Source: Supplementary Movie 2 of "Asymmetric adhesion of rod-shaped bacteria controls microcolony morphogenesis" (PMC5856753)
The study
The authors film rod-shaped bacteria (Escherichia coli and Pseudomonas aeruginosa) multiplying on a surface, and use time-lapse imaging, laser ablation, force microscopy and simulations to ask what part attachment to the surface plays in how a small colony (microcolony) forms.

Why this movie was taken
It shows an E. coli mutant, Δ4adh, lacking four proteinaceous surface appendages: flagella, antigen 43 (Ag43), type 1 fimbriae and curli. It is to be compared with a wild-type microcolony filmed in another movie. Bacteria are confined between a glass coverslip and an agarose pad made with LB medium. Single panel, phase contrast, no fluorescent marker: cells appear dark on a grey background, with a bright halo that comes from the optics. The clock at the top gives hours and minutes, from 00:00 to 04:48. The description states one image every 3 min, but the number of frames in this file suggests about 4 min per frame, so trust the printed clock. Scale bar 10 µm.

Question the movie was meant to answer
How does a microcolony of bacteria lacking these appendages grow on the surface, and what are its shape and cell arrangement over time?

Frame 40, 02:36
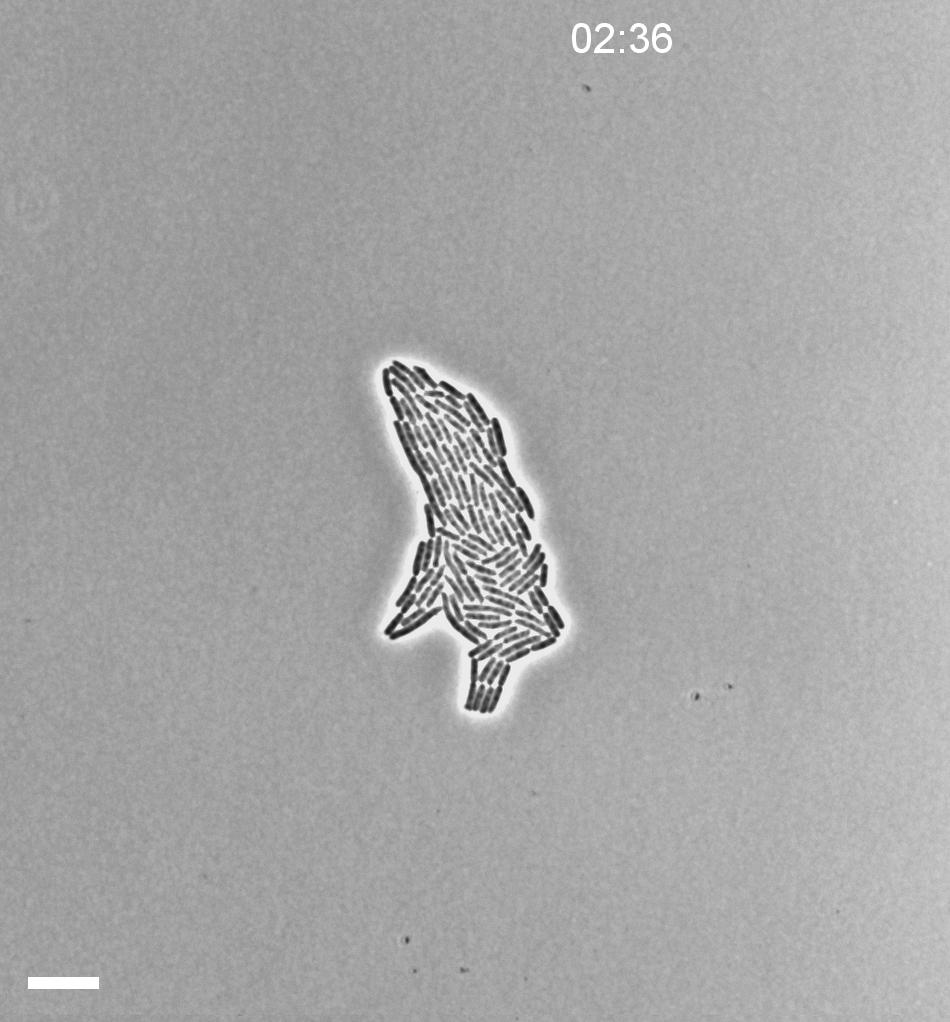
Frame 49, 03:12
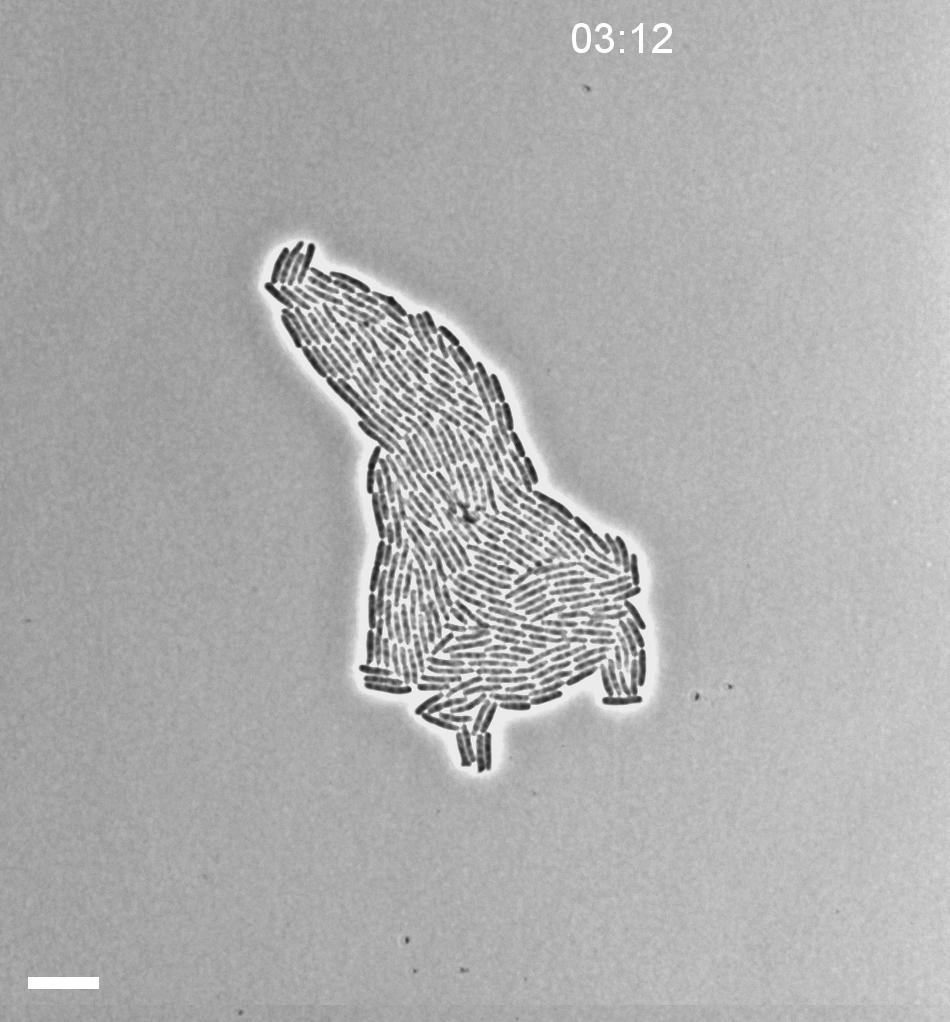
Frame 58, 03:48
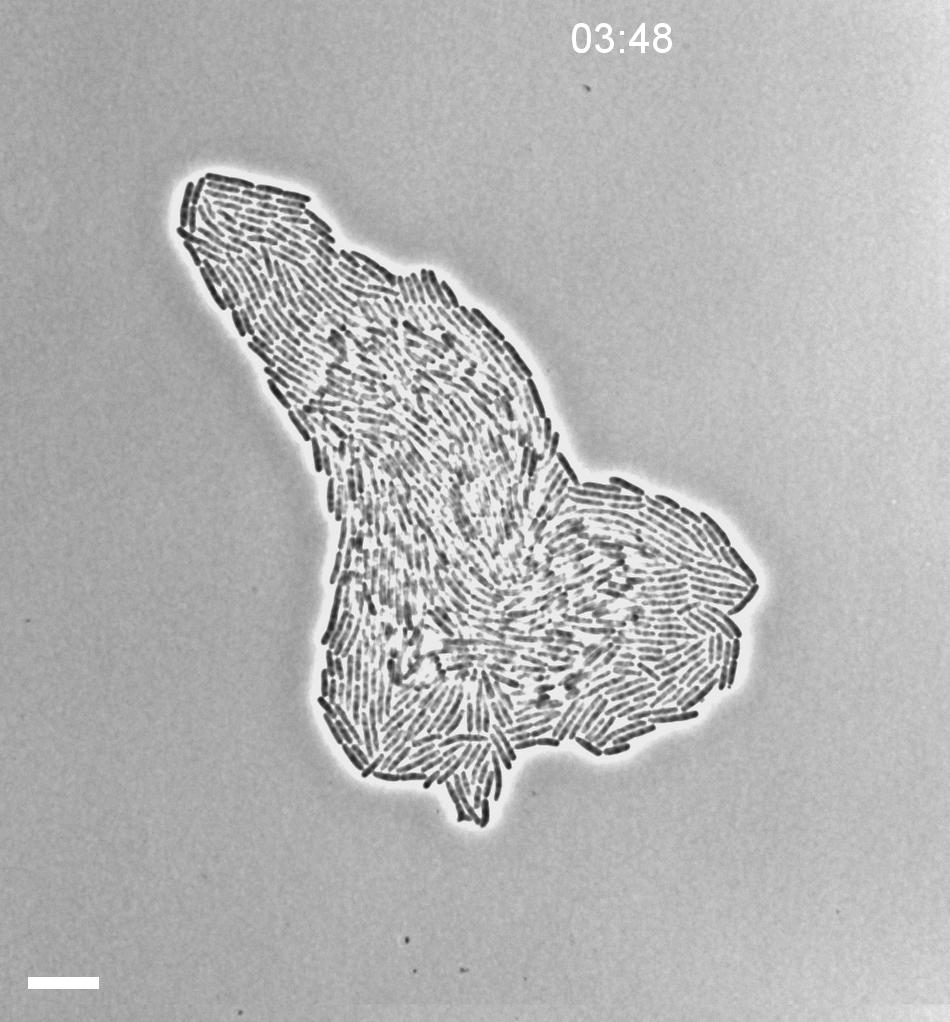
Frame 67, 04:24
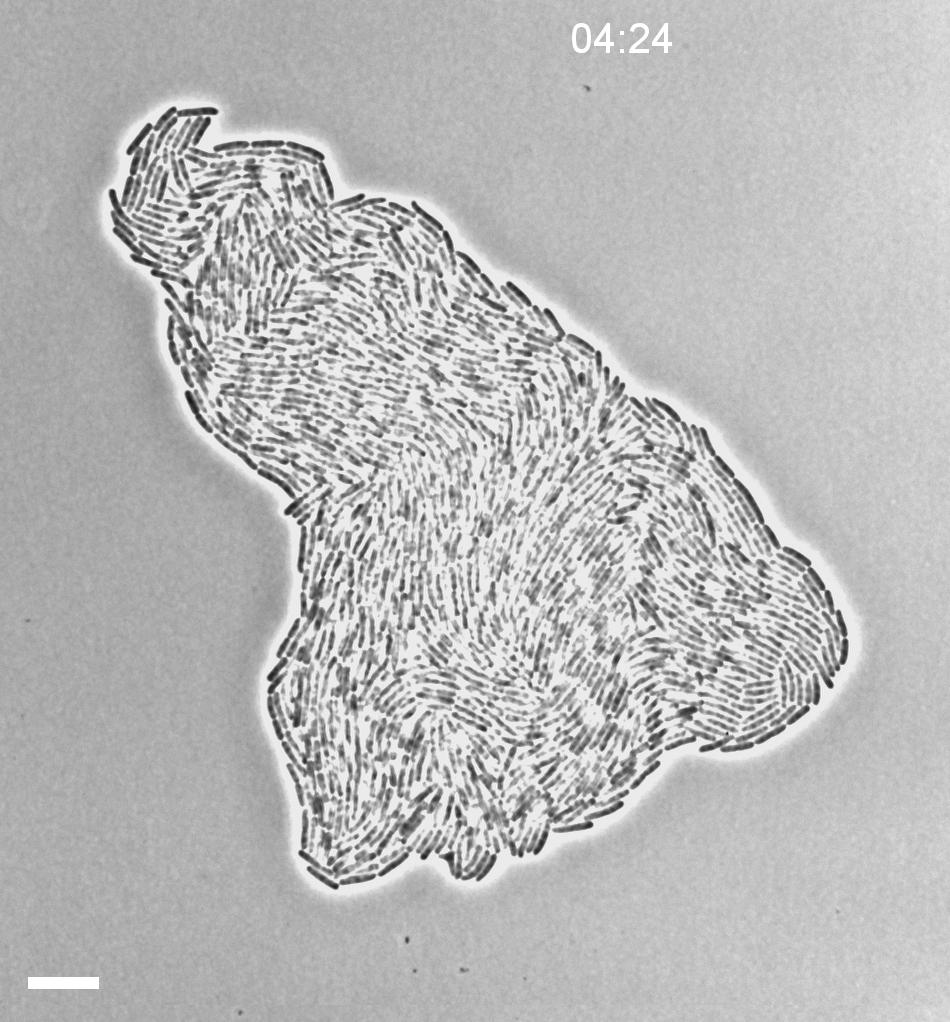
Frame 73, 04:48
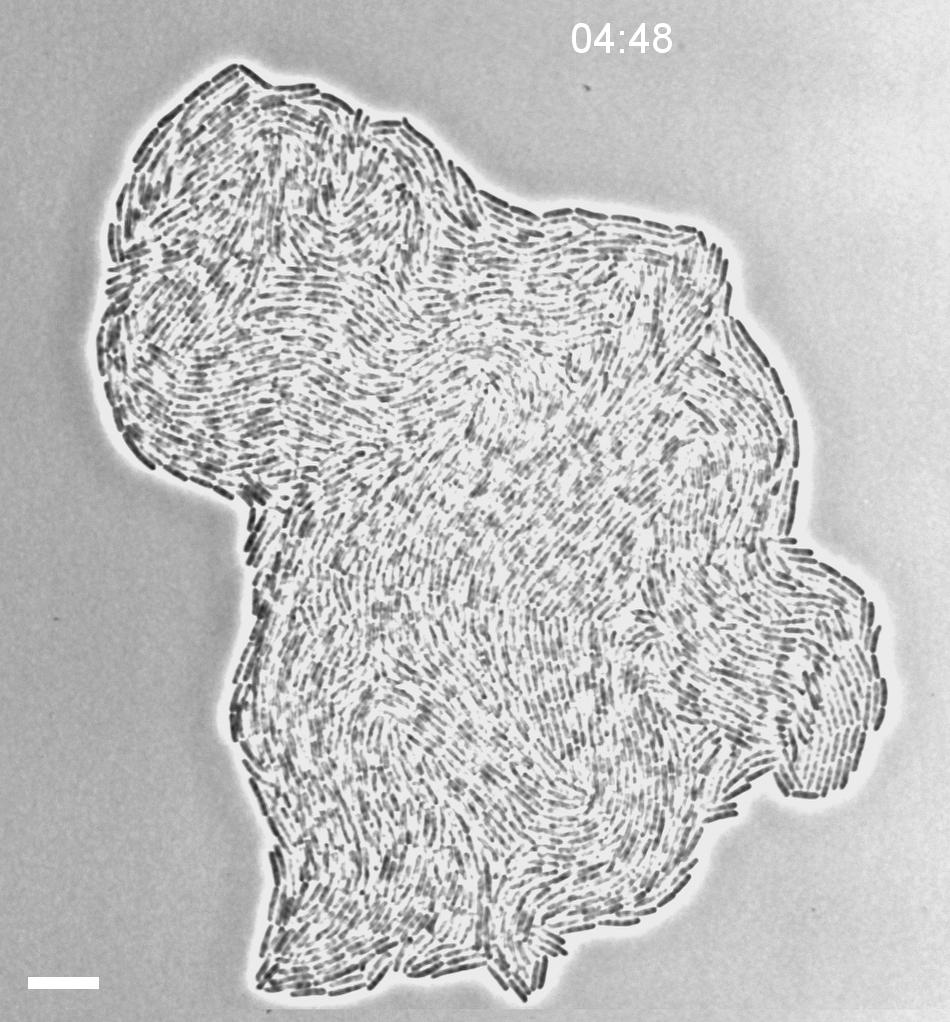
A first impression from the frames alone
The tail raft advances at nearly constant speed along a straight line and stays a few rods wide while the clone behind it multiplies. Seen: from 02:28 to 04:24 the tail tip moves roughly 25 µm, about 0.2 µm/min, with no obvious acceleration and only about 1 µm of sideways drift, although footprint rises more than tenfold and the body behind it folds and rotates. The free raft stays about three to five rods across and one to two rods long until about 03:32, where repeated doubling would give many more cells if all descendants stayed in it. Inference: a steady speed of this size is what about 8 µm of growing rod (roughly two cell lengths) would produce at a 25 min doubling. The tip may therefore feel only its own raft's elongation, while hinges at the raft base screen it from the rest of the colony and inner daughters are absorbed into the body. Local grip on the glass or agarose, or slower growth of these old-pole cells, are alternatives. The notes record the slow tail but not its constancy, straightness or fixed size.

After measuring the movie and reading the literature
Colony's tail lengthens about half by itself
In one colony, a narrow tail about four bacteria wide crept outward at an average 0.2 µm per minute while the colony grew about twelve-fold; roughly half of that motion came from the tail cells' own lengthening and the rest from a push by the colony behind.

Bacteria in a growing clone usually move outward faster the farther they sit from its centre. One narrow tail of this Δ4adh colony partly departs from that rule. Untested first: there is one tail, no force measurement and no cut, so the cause stays open.

The tip advances 25.6 µm from frame 38 to 67, averaging 0.22 µm/min, while area rises about twelve-fold. Specks exclude drift. "Constant" holds only on average: windowed speeds run from 0.14 to 0.34, sideways range is 2.6 µm, and other extremes of the colony are about as linear, though faster. While area still doubled every 25 min (frames 38-49), the tail held 0.22-0.23 as the head rose from 0.31 to 0.58.

The tail keeps four tip columns after 4 of 4 divisions. Its inner daughters fold aside fully in 2 of 4, half in one, and not at all in the last, after which the raft becomes a wedge. Raft cells grow nearly normally: 6 of 6 cycles double in 24-28 min.

How much does the raft move itself? Image correlation, applied identically to each tip, shows the tail losing 47% of its speed within 7 µm (CI 36-58%; under half tip speed in 8 of 16 intervals). That is not unique: the right spur loses 42%. What differs is behind: the tail is almost flat from 7 to 14 µm (a further 12%), whereas the right spur and early head lose 48% and 52% more. The near drop exceeds the far drop in 13 of 16 intervals, against 4 of 11 and 5 of 9. Against screening, tip and base speeds co-vary (r = 0.58), and the flat base is gone by frames 52-60 (4 of 9). Hinges placed by eye give larger own shares, 57-80% in three cycles. When neighbouring edges nearly catch up, the tip speeds to 0.61.

So the reader is partly right. Roughly half the motion is the raft's own lengthening and half a push that shows no rise with colony size over that hour. Ordinary graded expansion of a slow spur remains a serious rival. Old-pole grip is weakened by this strain's near-zero adhesion asymmetry, but other grip is not excluded.

The wild-type tail is slow with a short gradient but broadens, so no mutant trait is shown.

The source paper already plots uniform elongation, old cells at protrusion tips and daughter folding, but no tail kinetics. Another study reports the averaged linear rule. What remains is a modest, single-case departure from it.

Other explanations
1. No special screening: the tail is simply a narrow spur on the slow side, moved by ordinary graded expansion. For: right spur loses a similar share within 7 µm; all extremes linear; gradient becomes ordinary after f51. Against: near-flat base f36-51. About 25%, and cannot be excluded with one tail.
2. Slow old-pole growth. Against: 6 of 6 measured raft cell cycles double in 24.2-28.0 min (colony 24-25; two of six are near 28, slightly slower). Digitised by eye. One deformed tip cell stops visibly lengthening after about f59. About 3%.
3. Polar grip. Fig. 2b gives this mutant a near-zero adhesion asymmetry as isolated cells, which weakens old-pole grip; but Fig. 3c gives it nearly WT local force on polyacrylamide, so non-asymmetric grip or friction stays open. About 7% as main cause.
4. Constancy from second-layer onset: area doubling slows from 24.7 to 36 and 47 min. Likely contributes after f49, but not before, when the tail held 0.22-0.23 while the head rose 0.31 to 0.58.
5. Raft replenished from the body: in 4 of 4 divisions the outer cells stay. Under 2%. Drift or halo: under 2%.

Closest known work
Nearest: PMC5856753 (source, opened): uniform elongation, oldest cells at protrusion tips, daughter folding. Left as new: tip speed, column count and velocity profile of one tail.
PMC6180060 (opened): radial speed rises linearly with distance from the centre, azimuthally averaged over 32 colonies; bend distortions form domains. Left as new: a temporary local departure, near-flat 7-14 µm behind one tip (13 of 16 intervals).
PMC5493792 (opened): constant front speed from a nutrient-limited growing layer; different mechanism.
PMC4208374 (opened): friction and layer transition under agarose; no tail.
PMC12106844 (abstract only): linear expansion by verticalisation; relevant to rival 4.
PMC6533293 (abstract only): buckling and edge instability in chaining B. subtilis.

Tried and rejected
My first estimate that the raft supplies 55-80% of tip speed was narrowed to about half after the same-method comparison; the higher figure rests on hinges placed by eye (about ±2 px) in 3 cycles. The first zone in a check lies about 1-3 µm behind the tip, so 0.47 slightly understates the raft's share. Constancy as proof of screening rejected: other extremes equally linear. Slow old-pole growth rejected in 6 of 6 cycles. Global threshold masks failed at f54-60 and f71-73; fitted masks fail at f73, not used. Checks crashed and were rerun. A free exponential fit degenerated to a line. The head at f40-46 slides faster behind than at its tip, so its near-drop share is not meaningful.

